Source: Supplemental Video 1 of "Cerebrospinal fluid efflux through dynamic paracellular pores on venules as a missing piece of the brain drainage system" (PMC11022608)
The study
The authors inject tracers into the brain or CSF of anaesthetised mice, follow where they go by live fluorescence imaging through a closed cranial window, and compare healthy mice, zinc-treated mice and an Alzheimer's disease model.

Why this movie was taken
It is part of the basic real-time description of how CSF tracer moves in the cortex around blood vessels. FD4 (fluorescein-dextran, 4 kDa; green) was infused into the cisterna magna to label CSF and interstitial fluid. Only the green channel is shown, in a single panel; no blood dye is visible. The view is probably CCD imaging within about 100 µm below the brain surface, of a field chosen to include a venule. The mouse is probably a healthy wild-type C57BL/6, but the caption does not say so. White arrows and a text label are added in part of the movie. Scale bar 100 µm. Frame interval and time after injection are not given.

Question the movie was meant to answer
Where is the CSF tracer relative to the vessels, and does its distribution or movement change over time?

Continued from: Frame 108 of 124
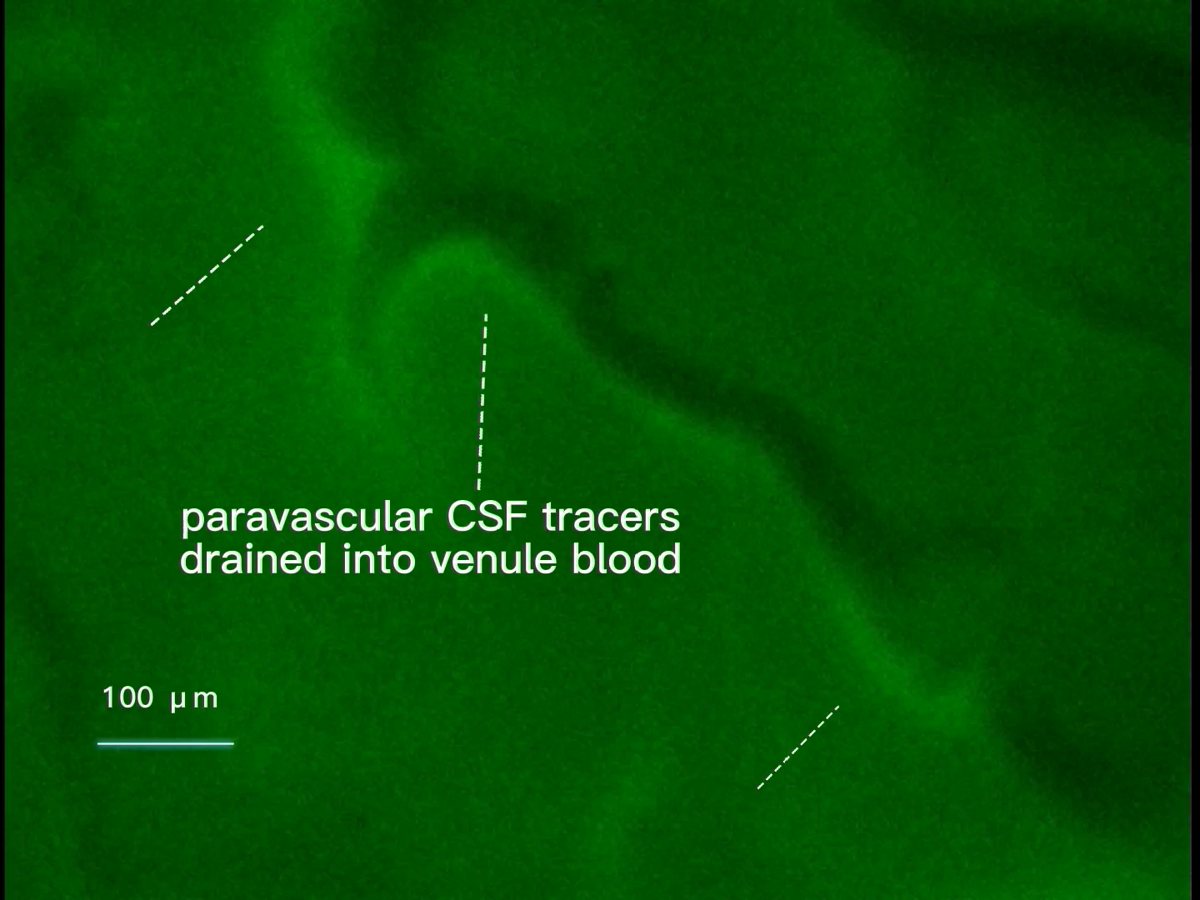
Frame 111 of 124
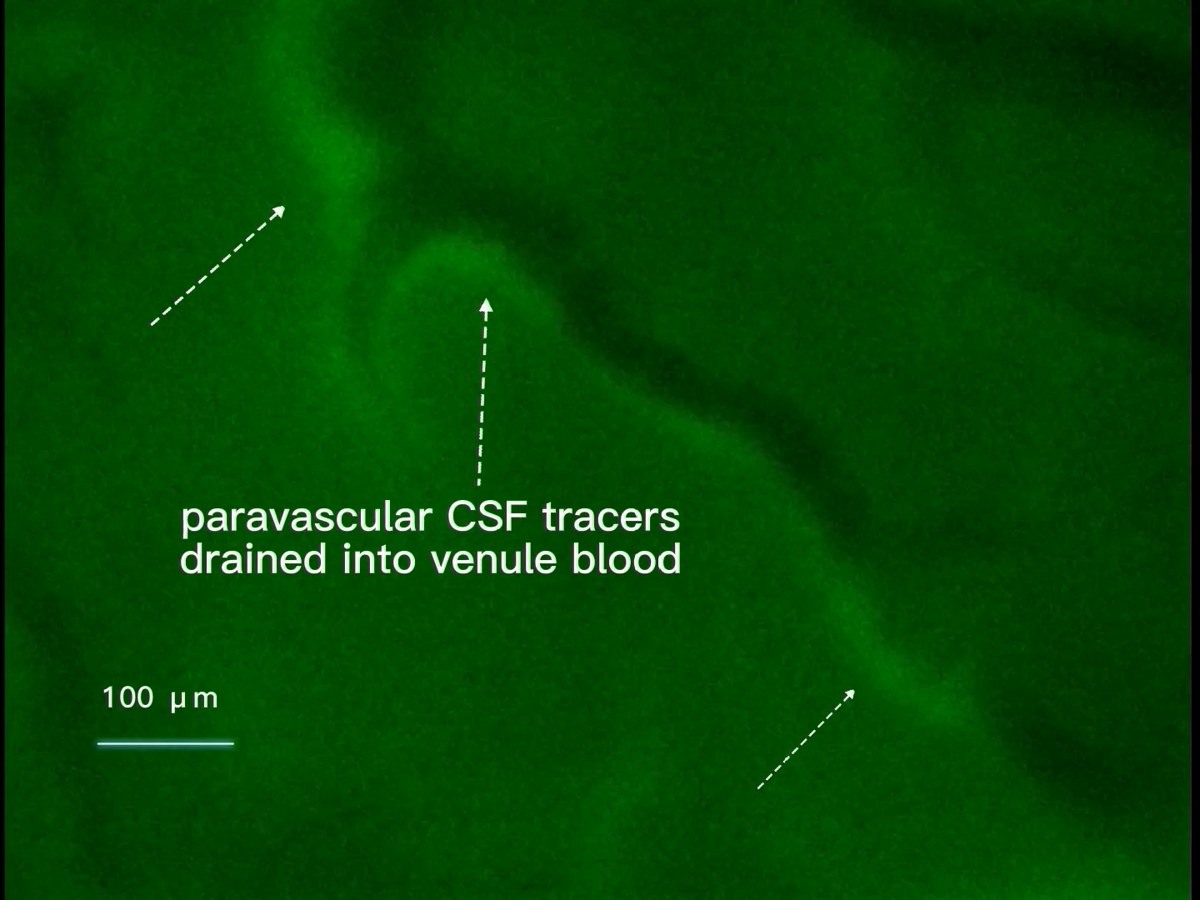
The tracer-lined boundary of the venule changes in one exposure, and FD4 stays on the same flank. The knot on the band moves a further 10–15 µm or so from the cleft. At the arch a new bulge rises behind the one that ran along the rim, and the rim between arch and patch loses some of its mid-length brightness. The strip at the patch gains a soft swelling just before its hooked end. The arch and band thus repeat a sequence seen before rather than simply relaxing in place.

The dark lumen over the arch does not measurably widen, so venule dilation is not the obvious driver. The whole field dims in this step, blood-filled lumens as much as tissue, reversing the earlier brightening. This is a change in illumination or camera background, not interstitial FD4 clearing, and should not be counted as drainage. The shoulder beside the lumen feeds no visible tracer stream into it.

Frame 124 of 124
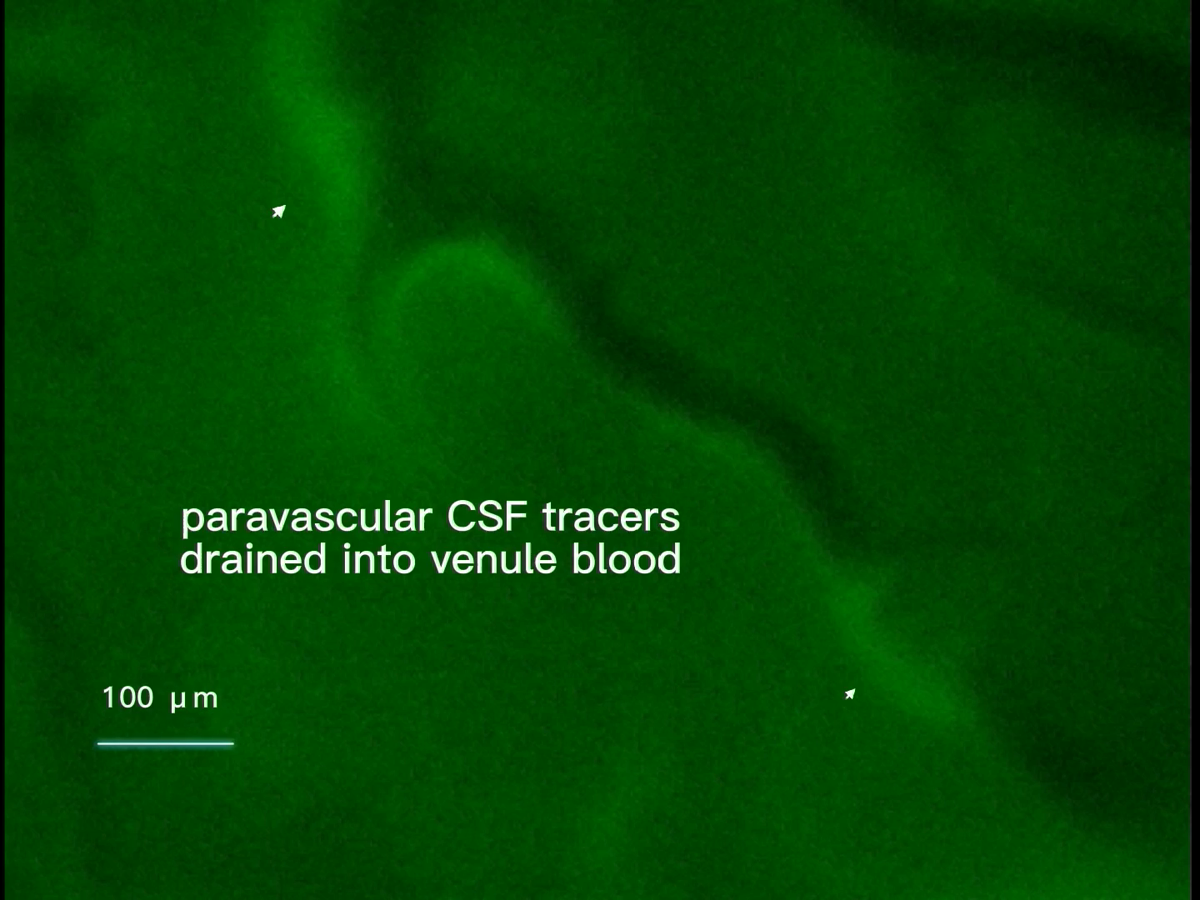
FD4 remains along the venule's flank as the movie ends, and its boundary with the lumen is still moving. The knot on the band travels another 20–25 µm or so away from the cleft and relaxes into a long, smooth sheath. A new bulge at the arch moves about 45 µm from the crest toward the patch. The cleft first deepens, with tracer closing around its blind end, and then becomes less distinct, while the patch broadens and regains its spur at the junction.

Refilling of the patch argues against a single permanent loss, but not against slow drainage balanced by fresh CSF inflow.

Overall, the tracer is not merely changing shape in place: bulges pass repeatedly along the vessel, away from the cleft on both sides. Paravascular fluid pushed along a soft space and a tracer-bearing stream inside the wall would both do this, and the frames do not separate them. The distal dark segment still shows no tracer stream, so drainage into venule blood remains the authors' interpretation; a blood dye, known flow direction and frame times, and downstream blood measurements would test it.

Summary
CSF fills the subarachnoid space and continues around cortical vessels. In other work, its solutes exchange with interstitial fluid from there, while exit along or into veins is debated. Here FD4 from the cisterna magna has already reached the cortex at frame 1. It gives a diffuse tissue signal and lines one flank of a dark vessel about 40 µm wide, labelled a venule by the authors, as a band, an arch and a patch. The patch shrinks to about half its bright area by frame 36, partly re-expands by 58, and keeps changing shape to the end. Along the band and arch, bulges of tracer shift along the vessel, most clearly from frame 58 onward. They move away from a dark cleft, probably a small branch, in both directions: about 10–14 µm per exposure along the band and roughly 15–20 µm along the arch and rim toward the patch. The tissue and distant vessels stay nearly still, so refocusing or brain movement is not the main cause. Thirty-five exposures are each held for about three or four frames; real times are unknown.

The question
The movie answers this partly. FD4 lies mainly along one flank of the presumed venule throughout, while most of the lumen stays dark (frames 1, 65 and 124). Its distribution does change: the patch broadens and narrows repeatedly (frames 22, 36, 58 and 75), and bulges pass along the vessel (band, frames 58–90 and 93–122; arch and rim, frames 72–108). Their apparent direction is consistent, outward from the cleft, though regular sampling of a faster rhythm could mislead, and a moving bulge need not mean net fluid flow. The movie does not establish the labelled drainage into venule blood. No tracer stream continues into the dark segment beyond the patch, but that segment may be upstream, and rapid dilution could hide slow entry. Tracer in a paravascular space also cannot be separated from a tracer-bearing stream hugging the inside of the wall without a blood dye and depth sections.

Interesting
1. Bulges of tracer move outward from the cleft on both sides, and form there repeatedly, roughly every 10–12 exposures. A branch delivering flow, or a wall movement spreading from it, could drive them; in other work arterial pulsation pushes perivascular fluid (PMC6242982). I am confident of the pattern, less so of the cause. Timed imaging with a blood dye, breathing and ECG recordings would test it.

2. At the patch, near a probable vessel junction, the edge facing the tissue stays within about 3 µm while the edge facing the lumen swings much further. This could be a compliant fluid pocket or two streams of blood meeting. Confidence is high for the local change and low for mechanism. Two-photon z-stacks with vessel-wall and plasma labels would separate them.

3. FD4 favours one flank, and other dark vessels, such as the one farthest from the band, lack an equally bright rim. CSF access may differ between vessels: with a larger dextran, perivascular label surrounded all pial arteries but only 16 of 26 pial veins (PMC11291892). Confidence is low, because tilt, focus and absorption also differ. Arterial and venous labels at matched depth would test it.

